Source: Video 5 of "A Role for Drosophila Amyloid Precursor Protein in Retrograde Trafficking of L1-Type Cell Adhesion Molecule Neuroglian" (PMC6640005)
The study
The authors film axonal transport in the giant fibers, a pair of large neurons in the adult Drosophila nervous system, and test how loss or altered forms of APPL, the fly homolog of APP, bear on it.

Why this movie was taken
It shows giant fiber axons in the cervical connective of an isolated nervous system from a young adult APPL null mutant (APPLd), to be compared with heterozygous controls filmed the same way. Nrg-GFP (shown in grey), expressed in the giant fibers with R68A06-Gal4, labels Nrg vesicles and also the axonal membrane. A section of axon was photobleached beforehand to lower the membrane background, so that labelled vesicles entering the bleached region can be seen. Single panel; printed labels mark the soma side (left) and synapse side (right), so rightward is anterograde and leftward retrograde. Confocal, stated as one frame per second; no clock or scale bar is visible in the frames supplied.

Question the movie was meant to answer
How do Nrg-GFP vesicles behave in axons lacking APPL, in terms of number, direction and manner of movement?

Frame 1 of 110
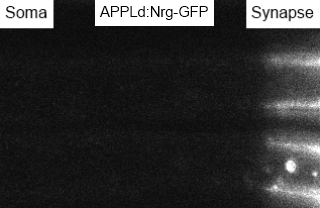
The two giant fibers carry the fly's escape command from the brain through the neck to the thoracic ganglia, and these long axons depend on motor-driven supply. Nrg, an L1-type adhesion molecule, is made in the soma and travels in vesicles. From other work, axonal microtubules are mostly plus-end-out, so kinesins carry cargo toward the synapse and dynein returns endosomes and degradative organelles toward the soma. APP family proteins have been proposed to help link cargo to motors or regulate transport, and this APPL-null axon tests whether Nrg vesicles still move in normal numbers, directions and manner.

At this moment the bleached stretch is an almost blank track: membrane Nrg-GFP there is nearly extinguished, and no clear vesicle has yet entered it. At the synapse end the unbleached membrane survives as four lines, most likely the paired edges of the two axons. Inside the lower axon sit one large, round Nrg-positive body and a smaller one, with another spot by its outer membrane. The large body is probably an endosomal or lysosomal compartment rather than a small transport carrier, but one frame cannot show its identity or whether it moves. Vesicles crossing from the soma side would be anterograde; those coming from this unbleached end, retrograde.

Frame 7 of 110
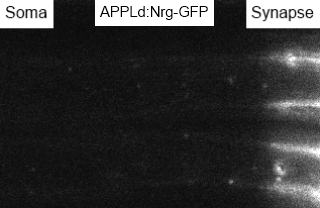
Without APPL, the giant fibers can still carry Nrg vesicles retrogradely. In the lower axon, the spot first seen by the outer membrane was a mobile carrier: it leaves the unbleached end and advances toward the soma in every frame. A vesicle in the upper axon follows a similar course, slowing toward the end. Such persistent, one-way runs suggest dynein-driven movement along microtubules rather than diffusion, though the motor is not labelled.

The large body also creeps toward the soma, but more slowly, and shows a dimmer centre with a brighter rim. That fits Nrg in the limiting membrane of a large endosome or lysosome, with slow movement perhaps reflecting drag or intermittent motor engagement.

Several faint vesicles now appear at once deep in the bleached stretch of both axons. They cannot be counted as arrivals from either end, because the membranes sharpen at the same moment, suggesting a focus shift. No anterograde run can yet be followed.

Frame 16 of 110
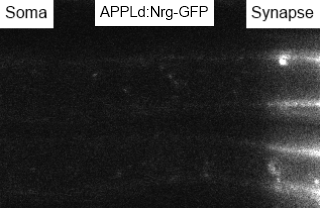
Retrograde traffic now clearly dominates in both APPL-null axons, since the faint vesicles seen earlier can be followed and the clearest runs head toward the soma. In the upper axon several carriers share that direction at different speeds. One lags near the bleach boundary and fades, while others go faster, and two or three end up close together mid-axon. In the lower axon, the outer carrier slows after a quick run and dims, and the one by the inner membrane decelerates. A few faint spots inside both axons keep exactly their place while others pass, so some Nrg organelles are parked. Pauses like these suggest motor detachment, opposing motors or crowding; fading may be bleaching or drift out of focus.

The large Nrg-positive body nearly stalls and stretches into an irregular curved shape, so it may be a deformable endosome or a cluster of organelles. A compact body at the upper membrane also moves somaward, then halts. No anterograde run is resolved, but dim carriers could be missed, and without the control this cannot be attributed to APPL loss.

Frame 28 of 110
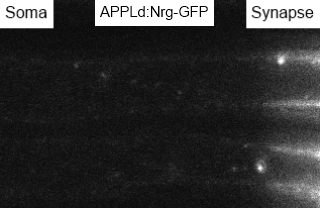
Retrograde delivery continues without APPL, and the stalled large body in the lower axon starts moving again. A small Nrg vesicle runs from the synapse side up to this body while the body is hooked and trailing a tail. Soon afterward a small carrier appears on its soma side and pulls ahead. The positions fit one vesicle passing at a fairly steady pace, though fusion followed by budding cannot be excluded. The body then draws into a compact ring with a bright focus and advances somaward, mainly in the last few seconds. This suggests a deformable endosome, perhaps tethered or pulled by opposing motors until dynein prevailed; rotation could also change its outline.

In the upper axon, a faint carrier near the outer membrane makes a long, nearly uniform somaward run, as expected of processive transport. The compact body there remains almost stationary, so mobility differs between organelles within the same axon. In the lower axon, a faint spot by the outer membrane does the opposite: it hovers, then creeps toward the synapse in the last few seconds. That displacement is still too short to call an anterograde run.

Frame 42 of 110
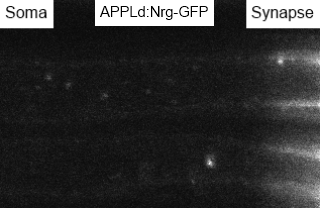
Transport runs both ways at once in the lower APPL-null axon. By its outer membrane, the small carrier that had begun creeping synapse-ward keeps going for the whole interval, covering about half an axon width in 14 s. A broad, blurred body crosses it heading somaward, so tissue drift cannot explain it. This is the first sustained anterograde run, though slow, and is probably kinesin-driven.

The large Nrg-positive body makes a sustained retrograde trip through the same axon, leaving the bleach boundary well behind. It moves quickest at first, then slows and continues unevenly. Its ring blurs into a broader patch before becoming a compact bright focus, which fits a deformable endosome or late degradative organelle pulled by a varying number of dyneins; rotation or focus drift could also change its outline.

In the upper axon, the brightest carrier on the soma side creeps, then roughly triples its somaward speed, suggesting renewed motor engagement or release from a tether. A fresh small vesicle enters from the synapse side near the inner membrane. The compact body by the outer membrane stays put and dims, so the block is local to that organelle.

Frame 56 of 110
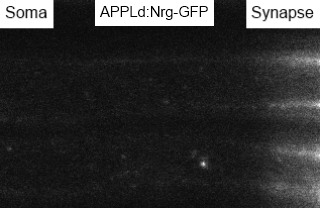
The large Nrg-positive body in the lower axon changes direction, its first clear reversal. It creeps somaward, springs back over a couple of seconds, holds still, then resumes toward the soma by the end, with little net progress. The compact body in the other axon does not shift with it, so tissue drift is unlikely. Around the reversal a faint signal lies just on its synapse side, resolving at times into a small separate spot, so it may be another carrier catching up rather than a tail. A tether recoiling or kinesin temporarily outpulling dynein could explain the spring-back. Meanwhile the small carrier that had been creeping synapse-ward by the outer membrane stalls within about two seconds and fades; later spots there lie farther somaward but cannot be linked to it.

In the upper axon, the leading carrier runs almost steadily out of the soma end, while a more diffuse body near the inner membrane also travels somaward, so retrograde clearance continues without APPL. The compact outer body stays almost fixed, then disappears, perhaps out of focus. A new vesicle appears at the lower axon's unbleached end, too briefly to assign a direction.

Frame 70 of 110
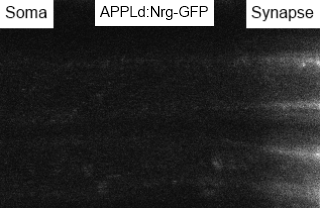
The large Nrg-positive body in the APPL-null lower axon now makes its longest synapse-directed excursion so far. It holds almost still for several seconds, moves toward the synapse over about five, then pauses without recovering the lost ground. Faint material farther toward the soma in the same axon drifts the opposite way, which argues against whole-tissue drift. This longer reversal makes simple tether recoil less likely; probably kinesin on the same organelle outcompetes dynein for a while. The body also dims and spreads from a compact focus into a diffuse patch, consistent with a flexible endosome changing shape, although focus drift could do the same.

Small carriers near the unbleached end of that axon still inch somaward before fading, so retrograde entry persists. The vesicle noted there earlier barely moves, then cannot be linked confidently to later spots. In the upper axon, a bright spot appears by the outer membrane in the unbleached region and stays put. No small carrier makes a clear anterograde run.

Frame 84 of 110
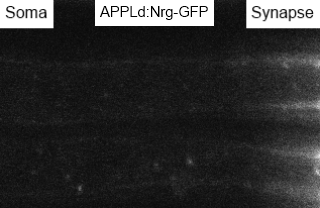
The large Nrg-positive body in the lower axon reverses again, more than recovering the ground lost during its synapse-directed excursion. It runs somaward fastest over the first five seconds or so, pauses, creeps on and settles as a compact focus. This supports a bidirectional tug-of-war in which dynein prevails overall, rather than permanent capture by kinesin. A smaller body appears just on its soma side and gradually pulls ahead; it could be a fragment, or a separate vesicle coming into focus. Nearer the soma, a carrier by the outer membrane steps back toward the synapse within about two seconds, hovers, then advances somaward in the last few seconds as it becomes a sharp spot, so reversals are not limited to the large body.

Close to the soma end of the same axon, a faint small vesicle runs synapse-ward for about four seconds, then halts. It is a much faster anterograde run than the earlier creeping one, so probably kinesin-driven delivery also operates without APPL.

In the upper axon, one vesicle makes a somaward run near the outer membrane while at least one other moves more slowly along the inner membrane. New spots at the unbleached end of both axons suggest continuing retrograde supply.

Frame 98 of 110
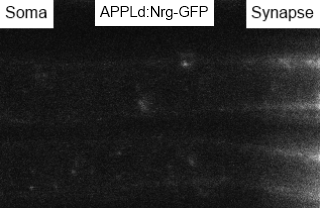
The lower APPL-null axon now carries Nrg rapidly in both directions. The small vesicle that had halted near the soma end rests for about three seconds, then runs synapse-ward for ten seconds over roughly two axon widths, as fast as the quickest somaward carriers. It passes oncoming vesicles, overlapping one for a moment, and stops just short of the stalled large body. In other giant fiber recordings nearly all anterograde Nrg carriers travel without major stops (PMC5570280), so these halts are notable, but one vesicle cannot tie them to APPL.

The large body dims without advancing, yet several smaller carriers on its soma side move somaward, including the one that had pulled ahead, which travels far before slowing, and the one by the outer membrane. A faint vesicle appears to pass the stalled body, suggesting a local tether or motor stalemate rather than a blocked axon. A blurred body by the outer membrane swings back toward the synapse.

In the upper axon, a large Nrg-positive body comes into focus and runs somaward at an almost constant speed, as expected of steadily engaged dynein, so size alone does not hold organelles back. A second body leaves the unbleached edge along the outer membrane in the same direction.

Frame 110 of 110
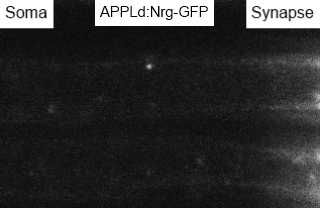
Retrograde transport continues to the end in the APPL-null axons, with organelles switching speed independently. In the upper axon, the large Nrg-positive body roughly doubles its somaward speed partway through, becoming a compact focus before dimming. A faint patch is left behind it, so a small carrier may have separated, although a second vesicle coming into focus would look similar. The body by the outer membrane runs somaward, then almost stops within seconds, as if motors disengaged or a tether caught.

In the lower axon, the small vesicle that had arrived from the soma side waits beside the large body for several seconds, then turns back somaward. The large body holds still, then creeps the other way, toward the synapse. Opposite movements in one axon favour local motor competition over drift. Carriers nearer the soma advance, then slow or fade, and a bright new body at the unbleached end hardly moves. Several faint spots in both axons have kept their place since the first seconds.

Overall, retrograde Nrg transport does not require APPL, and anterograde runs occur too, though only two were clear. Whether numbers or pausing are abnormal needs comparison across many animals.

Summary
Giant fiber axons depend on motors to move membrane cargo between soma and synapse; Nrg vesicles crossing the bleached stretch reveal that traffic. At one frame per second, the stretch starts nearly blank. By about 6 s, a carrier in the lower axon runs somaward from the unbleached end, and by 15 s several carriers share that direction in both axons, while a few spots stay parked throughout. The large Nrg-positive body, probably an endosome or lysosome, stalls and deforms near 15 s, then advances from about 25 to 41 s. It briefly springs back before 55 s, moves synapse-ward between about 63 and 69 s, recovers somaward by 83 s, then stalls and creeps back by 109 s. Its net movement is retrograde. Two small carriers in the lower axon run toward the synapse: one creeps from about 23 to 43 s; the other, from about 78 to 96 s, covers roughly half the visible bleached stretch with one pause, stops beside the large body and later turns back. From about 88 s another large body runs somaward in the upper axon. This fits dynein-dominated transport with some kinesin-driven movement, opposition or tethering, although neither motor is labelled.

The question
Partly answered. Direction: in these APPL-null axons traceable runs are mostly retrograde, with two clear anterograde small-carrier runs (frames 24–44 and 79–97). The one heterozygous control movie compared is also mostly retrograde, with at least one clear anterograde run. Retrograde bias need not reflect APPL loss: with GFP-tagged Nrg, most anterograde vesicles are barely visible even without APPL mutation (PMC5570280). Manner: some carriers run steadily, others pause, change speed or reverse, and a few never move. Slow carriers with changing speed and faster, steadier ones are both known among retrograde Nrg vesicles without APPL mutation (PMC5570280). Number: a rough count at five positions along two axons gives 35 retrograde crossings here and 41 in the control, too close and too few animals to call a difference.

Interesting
First, at least five compact Nrg spots inside the two axons stay fixed for about 100 s, moving only with the tissue, while none as clear persists in the control movie. Stationary Nrg vesicles also rise fivefold when the dynein regulator Lis1 is knocked down (PMC5570280), so loss of APPL might likewise weaken motor engagement. Confident about the spots, low confidence about the cause: the control membranes look less sharp, so focus may differ. Test by counting fixed spots in matched focal planes across many animals, with APPL rescue in the giant fiber.

Second, an anterograde carrier pauses, stops beside the large body and turns back, and the large body itself reverses while neighbours move independently. This suggests local motor competition or a tether. Confident about the movements, less about their cause. Test with Rab7 or lysosomal markers, a microtubule label, and partial dynein or kinesin knockdown.

Third, membrane Nrg barely refills the bleached stretch: the boundary stays in nearly the same place for about 109 s. Most surface Nrg may be anchored, perhaps through ankyrin and spectrin. Moderately confident; slow diffusion over this distance is an alternative, and the unbleached membrane itself loses about 40% of its signal during imaging, which would hide some recovery. Test by FRAP with an ankyrin-binding mutant of Nrg and a lipid-anchored control.

